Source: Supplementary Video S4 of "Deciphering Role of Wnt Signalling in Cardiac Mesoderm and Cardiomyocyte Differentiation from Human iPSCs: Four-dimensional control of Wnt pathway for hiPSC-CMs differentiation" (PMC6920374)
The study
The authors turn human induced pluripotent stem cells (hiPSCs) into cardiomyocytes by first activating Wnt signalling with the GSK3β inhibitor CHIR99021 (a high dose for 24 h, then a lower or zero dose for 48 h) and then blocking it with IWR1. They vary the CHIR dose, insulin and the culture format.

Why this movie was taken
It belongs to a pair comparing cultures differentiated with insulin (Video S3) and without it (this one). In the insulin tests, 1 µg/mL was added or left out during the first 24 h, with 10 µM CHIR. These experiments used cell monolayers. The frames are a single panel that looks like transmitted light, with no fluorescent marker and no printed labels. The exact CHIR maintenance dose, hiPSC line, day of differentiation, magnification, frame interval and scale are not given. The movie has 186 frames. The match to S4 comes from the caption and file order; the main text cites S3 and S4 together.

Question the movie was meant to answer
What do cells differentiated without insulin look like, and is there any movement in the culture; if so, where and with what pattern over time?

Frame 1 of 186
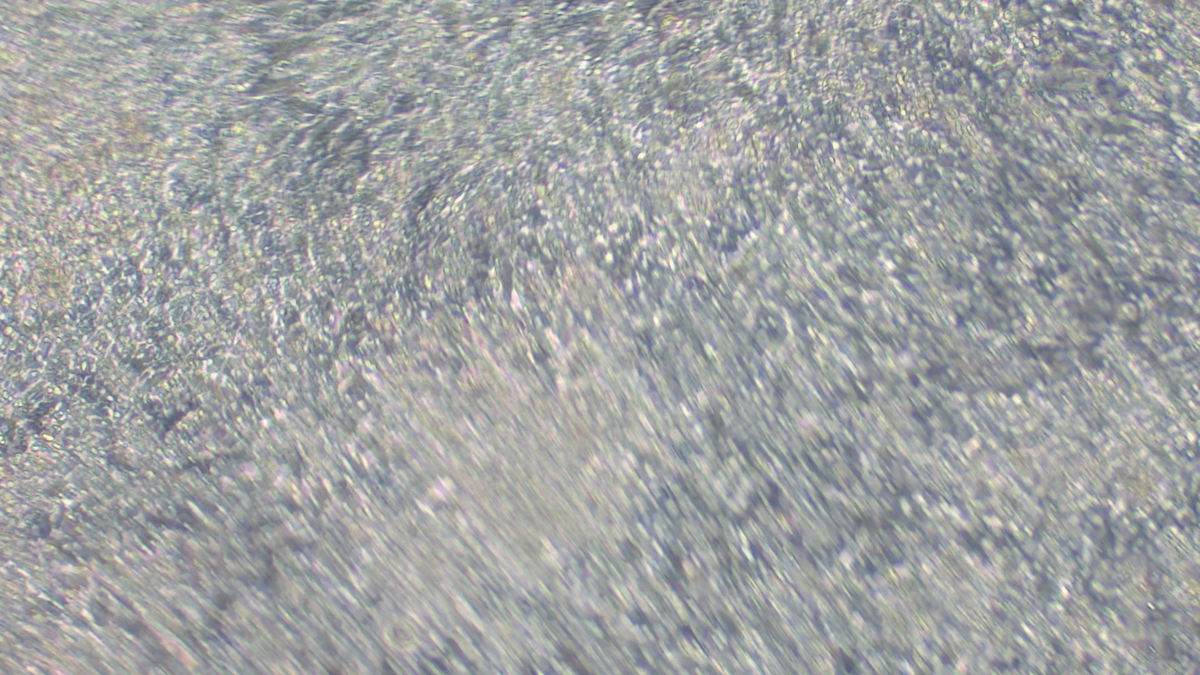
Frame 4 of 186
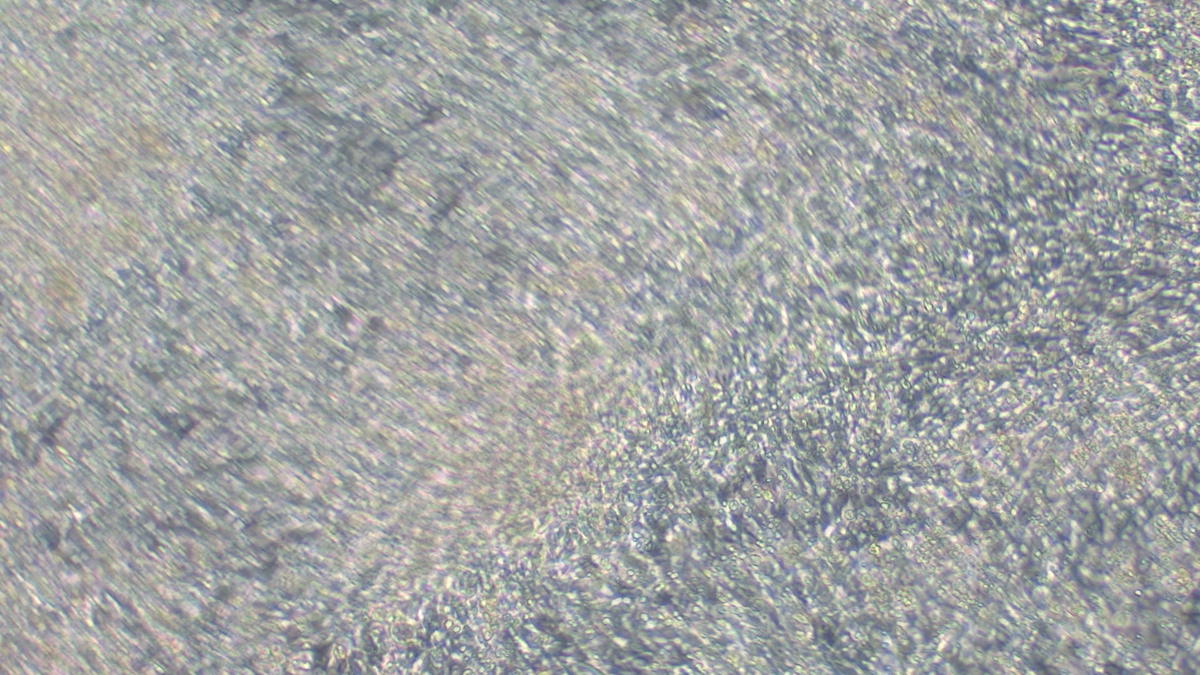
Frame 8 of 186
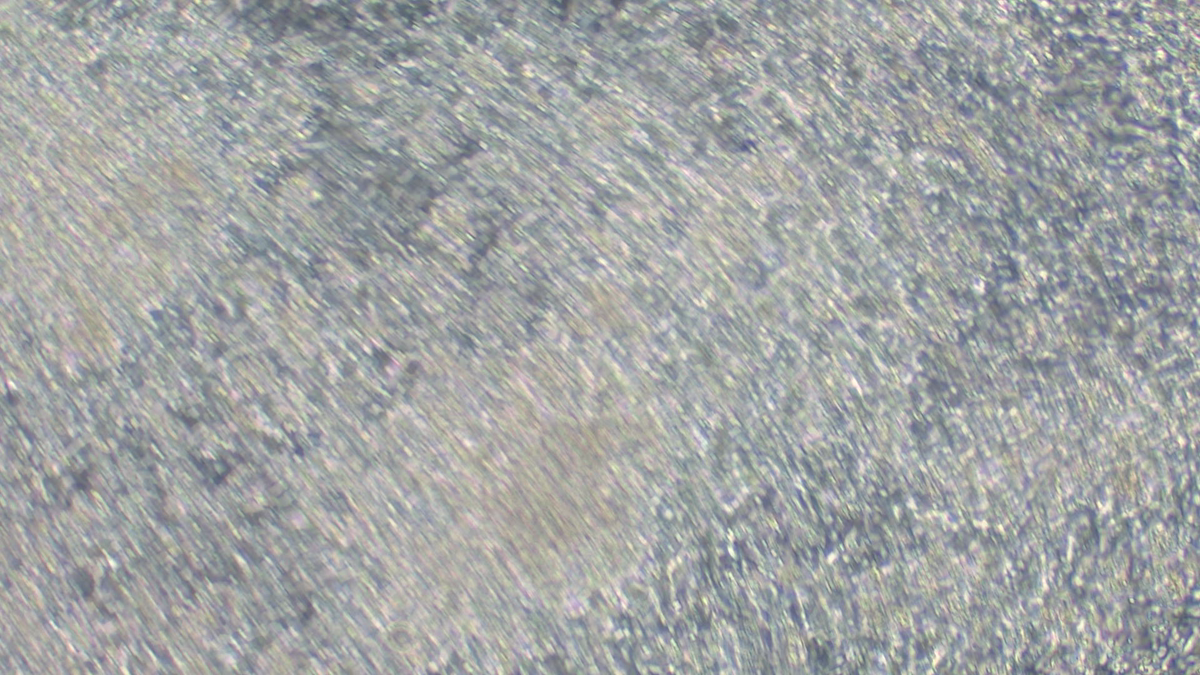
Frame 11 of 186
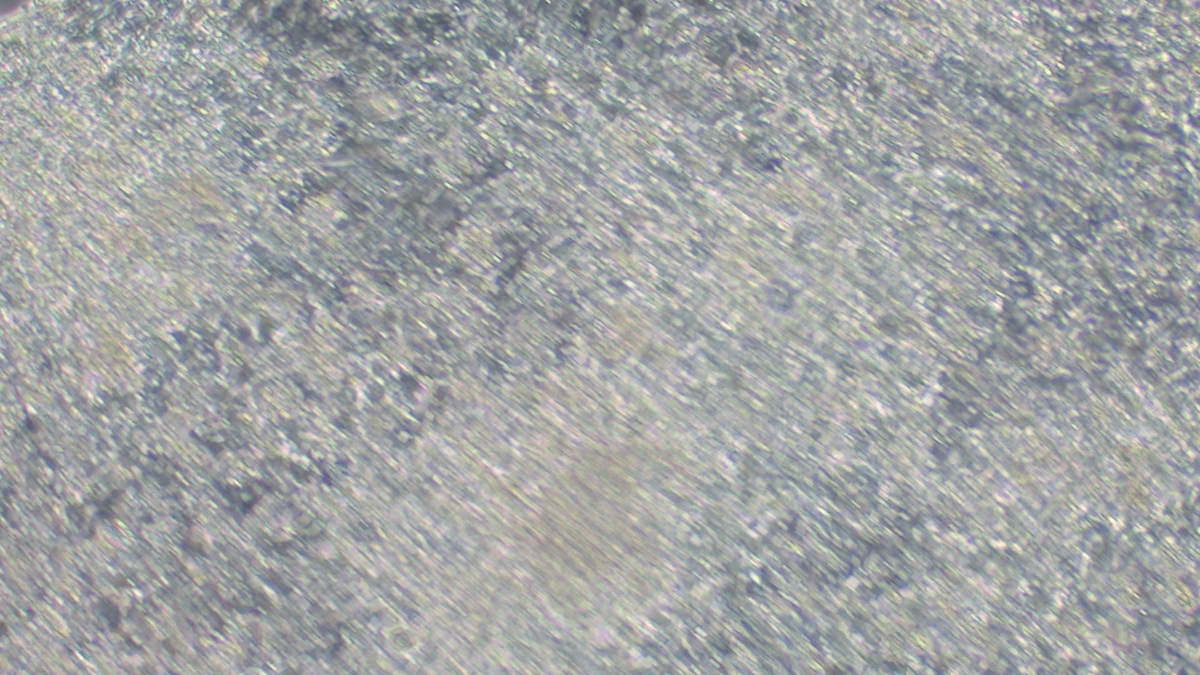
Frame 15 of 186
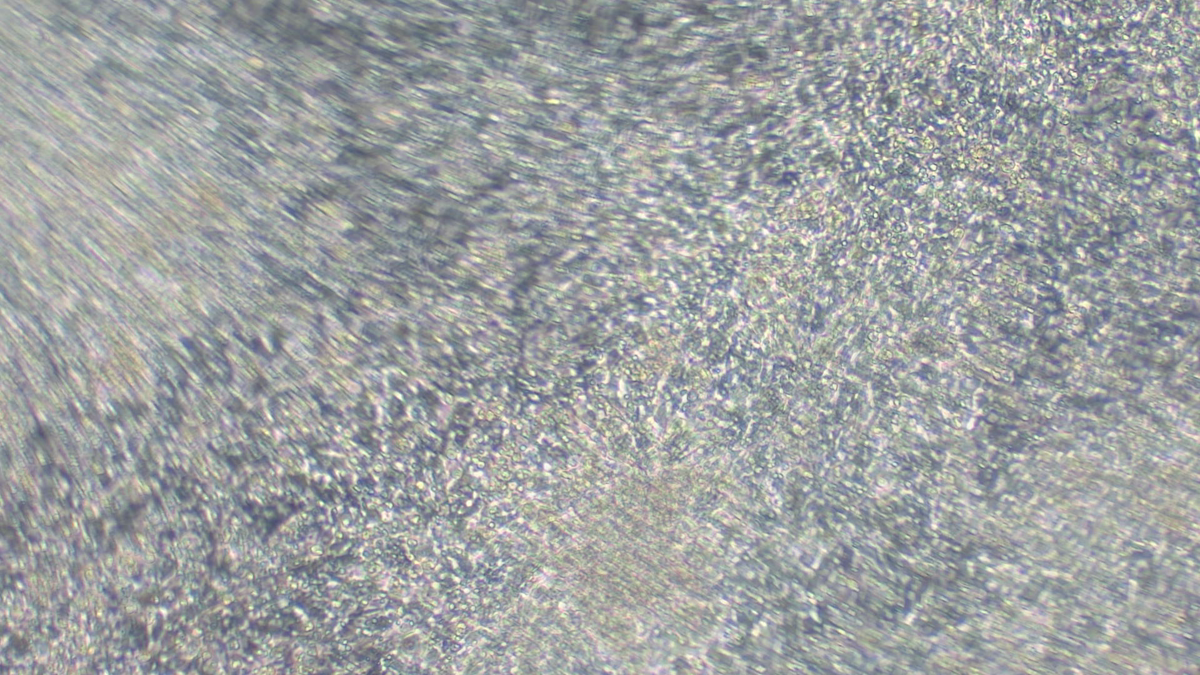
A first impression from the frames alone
Strict two-beat alternation of where pulls and returns end, kept through the whole recording. Seen: deep pulls (ending near frames 1, 32, 63, 93, 122, 149, 180) alternate with shallow ones (near 20, 48, 75, 105, 137, 168), and full returns with short ones. Frames two beats apart, such as 1 and 32 or 53 and 79, are almost superimposable, while adjacent beats are not. Established: cardiac tissue can alternate through beat-to-beat changes in calcium release or through alternating intervals. Inference: a stable period-2 state in an apparently unpaced sheet could reflect immature calcium handling, or a beat rate close to the limit of relaxation. The background does not mention it. Skipped frames could distort the depth of a rapid turn, but would be unlikely to give a strict order over about 13 beats.

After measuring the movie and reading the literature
Heart-cell sheet beats in alternating pairs
In this movie, and strictly in one other of the five opened, a spontaneously beating sheet of human stem-cell-derived heart muscle alternates every beat between a full and a short return, and between a shallow and a deep pull; the cause was not tested.

What could not be tested comes first: with no voltage, calcium, force or clock time, the cause of this rhythm is open. S5 was not tracked, and S1 and S6 moved too little, over too few beats, for their lack of alternation to count.

The rhythm itself is real. In S4, 13 of 13 pull ends and 12 of 12 returns alternate without overlap: about -124 and -110 px, then about -1 and -13 px. Whole-frame correlation, without tracking, pairs the same beats. Skipped frames exist, since steps come in single and double sizes, but they cannot put tissue at two repeatable positions.

The order is full return, shallow pull, short return, deep pull. On average the S4 pull is 109 or 112 px, so a deep end is mostly a similar pull begun from an incomplete return. The larger difference in return length, 123 v 98 px, is simply the sum of the two end-point differences and is not separate proof of faulty relaxation. The effect is regional: 4-7% of the beat at upper left, 26-29% at lower right. Pulls from full return are shorter at 10 of 13 landmarks and longer at 3, which does not fit one uniform strong/weak switch.

S2, also without insulin, repeats both alternations in 4 of 4 landmarks listed beat by beat. There, however, many pulls from short return are also longer, up to 133 against 121-123 px at one landmark. S3 alternates at one end only. Thus 2 of 6 movies show it strictly.

I favour spatially uneven electromechanical alternation (about 50%, inferred). Alternating beat intervals are a serious rival (about 35%): in reconstructed time all 15 S4 landmarks show short-long pull intervals, though the fit assumes a two-beat repeat and several periods fit. In S2 the interval difference varies with position and returns are almost evenly timed, which favours a local element, but S2 also has irregular frame steps. Passive mechanics would need nonlinearity.

The source text searched, Figs 1 and 4 and supplement text do not report it; supplement images and Figs 2, 3, 5, 6 were not viewed. PMC11666346 already shows contractile and calcium alternans in human iPSC cardiac sheets, spontaneous beating included, after isoproterenol. What remains is a graded alternation of end positions without a stated drug or pacing, in two movies. Timestamped voltage, calcium and motion imaging, spontaneous and paced, would decide between the two leading readings.

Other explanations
1. Alternating beat intervals (long-short rhythm), about 35%. For: 15 of 15 S4 landmarks agree in direction (about 18.3-19.8 v 23.1-24.7 steps), and every tried period from 36 to 46 gives the same direction; S2 also has short-long pull crossings at 4 of 4 landmarks. An early pull would cut a return short. Against: the size varies over the sheet (S2 0.7 to 1.7 frames), return crossings are nearly even in S2 (18.66 v 18.70), and a different starting point alone moves a crossing (estimated about 1 step in S4 and about 0.4-0.6 frame in S2 of interval difference). In S4 the time fit assumes a two-beat repeat; S2 also has irregular steps, so it is no clean clock. Not excluded, and may coexist with the leading explanation.

2. Passive mechanics of a loosely held sheet, about 10%. For: clear cases have large motion. Against: a linear passive sheet under identical regular beats cannot alternate (established); nonlinearity such as buckling would be needed. Attachment was not measured.

3. Skipped frames, below 3%. They exist, but cannot place tissue reproducibly at two positions; slow turns are sampled by several frames.

4. Tracking drift, below 2%. Fixed-position summing drifted and was discarded; whole-frame correlation shows the same pairing.

5. Stage or focus artefact, below 2%. The alternation is spatially graded, not a uniform shift. Streaking in frames was examined and not needed for the measure.

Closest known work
Nearest opened: PMC11666346 (passages). hiPSC-cardiomyocyte sheets show alternating strong and weak contraction under pacing and, after isoproterenol in atmospheric CO2, during spontaneous beating (about 68 beats/min); calcium alternates too. Same: human iPSC cardiac sheets, alternation without pacing. Differs: it was drug-induced with force and calcium measured; here no drug is stated, and what is measured is position. Left as new: a graded alternation of end positions, seen strictly in 2 movies, with sign reversal of pull-length difference in one. A low-CO2 effect during filming is possible (inference).

PMC7511828 (passages): motion vectors in spontaneously contracting hiPSC-CM monolayers and biphasic relaxation; passages returned for my alternans search contained no alternation.

Not opened, search abstract only: PMC3390356 (imposed cycle-length oscillation and alternans); PMC8041714 (omecamtiv, slowed relaxation and alternans); PMC4829862 (islands of discordant alternans in rat monolayer models).

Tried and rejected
Summing displacement at fixed image positions drifted and was replaced by landmark tracking. A first tracker gave no output, probably timed out. Affine strain at end points was noisy (area: deep -1.8 ± 1.6%, shallow 0.4 ± 1.0%), so local contraction is not assigned. Time reconstruction by dynamic programming fits several periods about equally; interval size is not settled. S2 (55,250) and S3 (90,200), (90,220) failed tracking. Dropped after self-check: that the return-length difference is separate evidence for a relaxation fault (it follows arithmetically from the end points); that pull length hardly changes in both movies (S2 pulls differ); that this is common to strongly beating sheets; that S3 repeats it fully. No insulin effect is claimed: one movie per condition.

